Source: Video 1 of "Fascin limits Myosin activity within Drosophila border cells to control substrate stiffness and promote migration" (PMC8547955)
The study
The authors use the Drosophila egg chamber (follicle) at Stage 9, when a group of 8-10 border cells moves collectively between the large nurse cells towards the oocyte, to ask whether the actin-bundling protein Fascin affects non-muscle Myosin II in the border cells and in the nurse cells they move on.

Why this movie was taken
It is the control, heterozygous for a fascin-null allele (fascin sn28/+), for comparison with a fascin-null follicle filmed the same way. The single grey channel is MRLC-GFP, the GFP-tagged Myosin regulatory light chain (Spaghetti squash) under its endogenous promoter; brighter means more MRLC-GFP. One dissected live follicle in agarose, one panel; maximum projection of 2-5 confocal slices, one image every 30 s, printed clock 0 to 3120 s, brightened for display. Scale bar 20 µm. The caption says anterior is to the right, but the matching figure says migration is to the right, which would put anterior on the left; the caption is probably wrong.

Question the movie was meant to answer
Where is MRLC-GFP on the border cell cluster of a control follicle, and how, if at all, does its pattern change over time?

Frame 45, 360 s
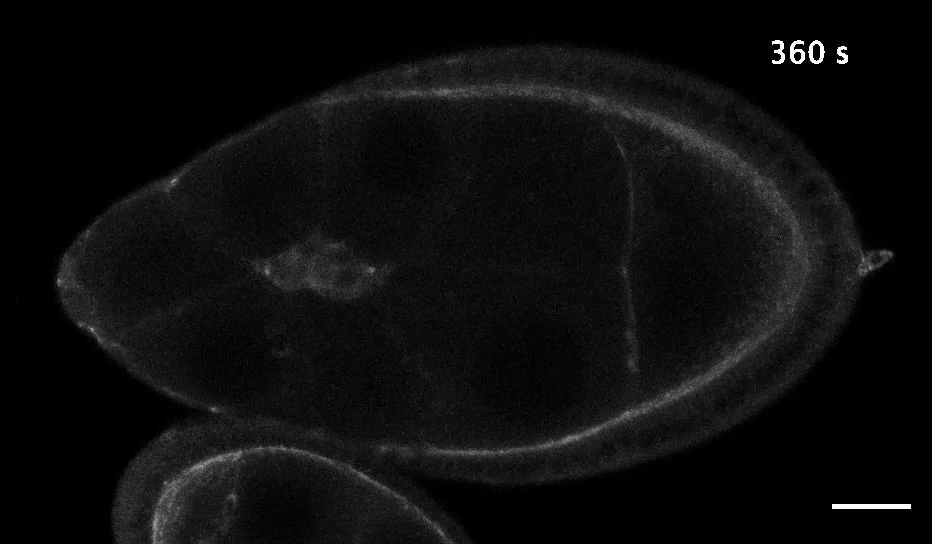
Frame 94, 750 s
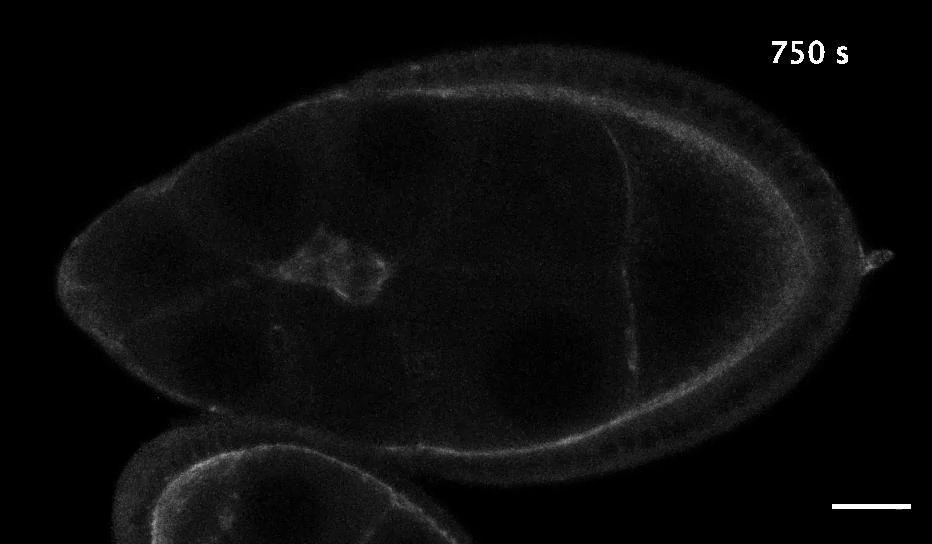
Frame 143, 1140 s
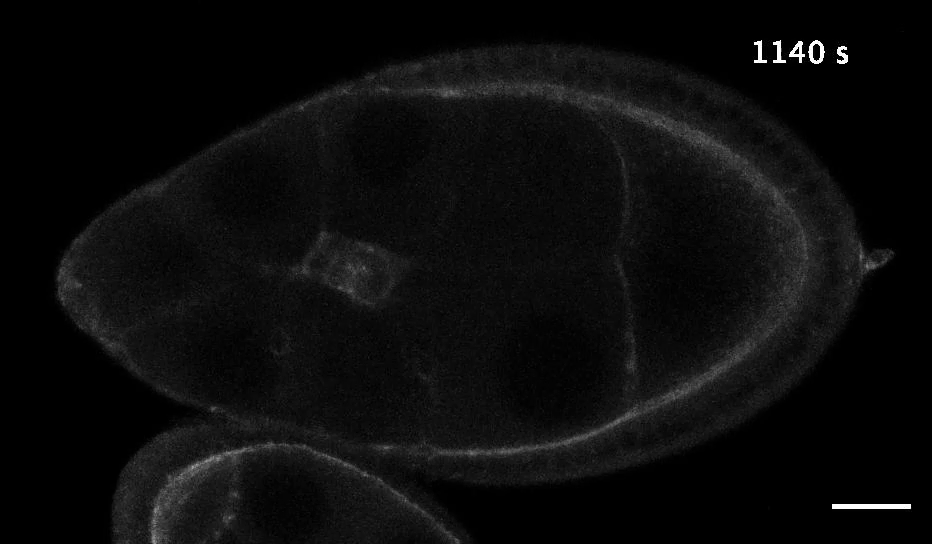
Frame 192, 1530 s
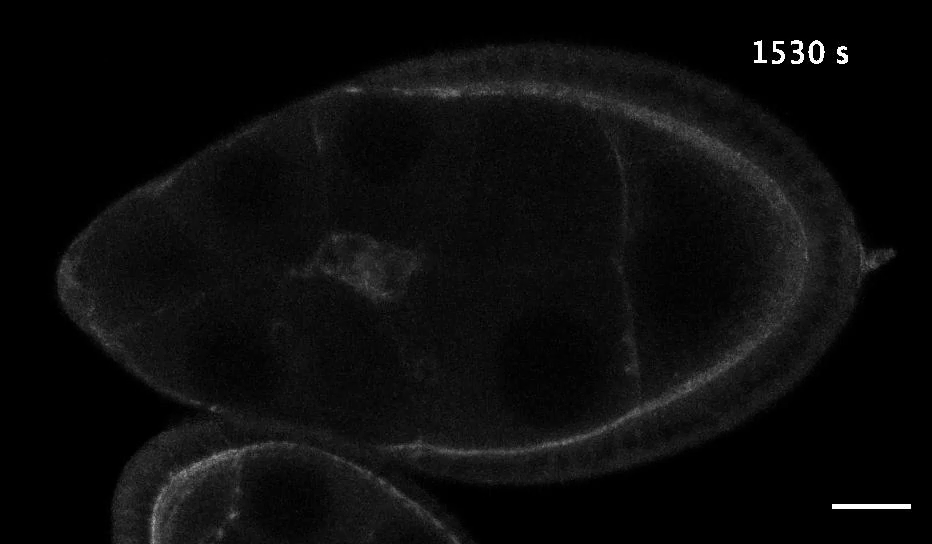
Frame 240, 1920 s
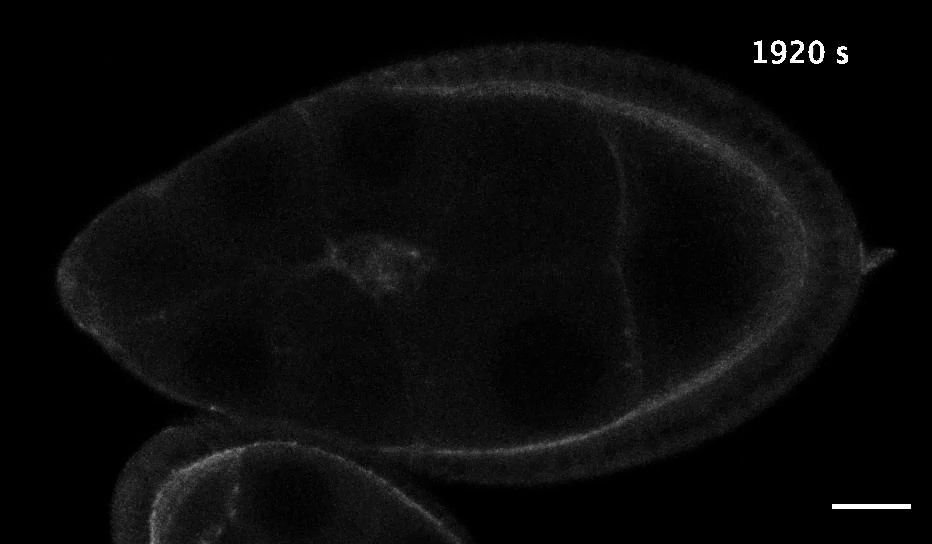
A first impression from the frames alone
Border cells are held at nurse cell junctions, and a myosin streak coincides with release of one corner. The cluster draws out to a point twice, each time where a nurse cell boundary meets it, and the corner moves far less than the passing cell bodies. The second corner draws in by 1-2 µm while an MRLC-GFP streak lights its rear side at 2850-2910 s. Border cells are known to grip nurse cells through E-cadherin. The inference is that nurse cell junctions act as local grips or wedges that side and rear myosin must release, so myosin might be recruited by local stretch. The first corner rounded off without an equally clear streak, so the cause is open.

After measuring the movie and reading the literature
Border cells point into nurse cell junctions
In one fly follicle, two side points of a moving border cell group stayed where boundaries between the surrounding nurse cells met it while the group moved on; myosin streaks flickered at one of them, often with a small inward pull, but the movie does not show that they release a grip.

What is missing comes first. To show that nurse cell junctions grip border cells and that myosin frees them needs an adhesion marker, full volumes and a perturbation. None is available. The test that could be run, streak strength against corner movement, gave no correlation beyond the null at or after the streak.

What is seen is smaller but real. In this control follicle the border cell cluster is drawn into points. Two lie on its flanks, and in both cases (2 of 2, one follicle) the point lay near a boundary between nurse cells and lagged the cluster. The upper stayed within about 2 µm while the cluster advanced 11 µm; the lower moved 2.8 µm against 6.3 µm. Drift is negligible. Corner detections are enriched near boundaries: 41 of 60 against 30% of the outline, and 39 of 52 against 42% in the fascin-null movie. These repeat a few corners in two follicles, with boundaries traced by eye, and the fascin-null cluster also keeps one corner away from any traced boundary.

Staying put is not being held. The upper point never let go: it slid along the cluster and became the tail contact, as expected if soft cells fill the wedge where two nurse cells part. Some drag is possible, because the boundary's inner end moved forward 1.5-2 µm, but it did not spring back.

The myosin streak at the lower point is real, 3.2-4.1 times the cluster median at 2850-2910 s, with a 1.4 µm draw-in. It is one of four episodes there. Three of the four began with an inward step, which favours local contraction. But three of six inward steps had no streak, the thresholds were chosen afterwards, and after the first two episodes the tip re-extended by 2.8 µm. The movie ends too soon after the last streak to tell release from another flicker. Across the rim, in 2 of 2 movies, the edge moves in about 0.13 µm in the minute up to a myosin maximum, so small pulls with myosin need no special role for corners.

The source passages and Figures 2 and 8 report puncta lifetimes and a force balance, not corners; Figure 2-figure supplement 1 was not opened. Pulsed cable myosin and rim retraction are published, and a later model cites guidance by nurse cell geometry. Three key papers could not be opened. Corners at junctions stand for these follicles; grip and release remain untested.

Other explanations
1. Adhesive grip at junctions released by myosin (first reader). For: lagging points, boundary tilt, and 3 of 4 streak episodes starting with an inward step. Against: no recoil, corner 1 slid rather than let go, re-extension after two episodes, 3 of 6 inward steps without a streak, no correlation in the continuous test, no adhesion marker. About 12% for the complete claim; some adhesion at the interface is established knowledge but not measured here.
2. Local rim contraction, not specific to corners, coinciding with small pulls. For: the 3 of 4 above; and in 2 of 2 movies the edge moves in during the 60 s up to a rim MRLC maximum (rho -0.095, null -0.043..0.038; and -0.127, null -0.080..0.046), about 0.13 µm for the brightest 5%. After the maximum: Video 1 no link for 90 s; Video 2 a further weak inward link (t to +60 s rho -0.111, null -0.078..0.044). At +120 to +180 s both show weak outward movement (0.052 against 0.037 limit; 0.148 against 0.048). Against: tiny effect, edge finder failed at some concave places (a check picture), brightening may be compaction. About 50%.
3. Chance overlap of common puncta with tip jitter. For: 5.8 peaks of at least 1.8x per frame, null correlation and steps without streaks. About 35%.
4. Slice or focus effect in a 2-5 slice projection. Not excluded for steps of about 1 µm; unlikely for corners lasting 10-20 min.
5. Active side protrusions into the gaps. Not excluded, about 20%.

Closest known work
Nearest opened: PMC9556596 (passages read): pulsed Sqh at supracellular cables and cable-protrusion boundaries, changed by optogenetic Rac1/Rho1. Same: myosin pulses beside pointed regions. Differs: not tied to nurse cell boundaries.
PMC6718686 (passages read): maps rim extension and retraction, retraction at the rear, and a role for contractility in front and side protrusions. Not tied to junctions.
PMC7200163 (passages read): Sqh-GFP in dynamic peripheral foci; cites E-cadherin for traction on nurse cells and Aranjuez 2016 for myosin waves that keep cluster shape. No boundary corners in what I read.
PMC13128136 (passages read): simulation with junction geometry, tangential traction and pauses; cites Dai 2020 on tissue topography, Prasad and Montell on lateral protrusions, and George et al. on geometry and speed. No myosin timing.
PMC8547955 (source): same movie and puncta, no corners.
Not openable: PMC8103818 (Dai 2020), PMC4907723 (Aranjuez 2016), PMC6743363 (Mishra 2019); the likeliest places for overlap.
Left as new, at most: two flank corners followed against nurse cell boundaries in one follicle, with myosin timing at one.

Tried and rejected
Repeated frames, drift and bleaching as causes (rejected). Whole-rim mask test: negative link between rim MRLC and later outward movement in both movies, distrusted because bright pixels enlarge the mask and then fade, and the Video 2 mask area jumped; replaced by an intensity-clipped edge. Corner ROIs in checks included interior cell contacts; replaced by a rim-only ROI, for corner 2 only, so corner 1 has no clean rim-only myosin series. The first corner census (35 of 64 within 2.5 µm, 33% of outline) used an outline with false notches and crashed on Video 2; replaced by a check.

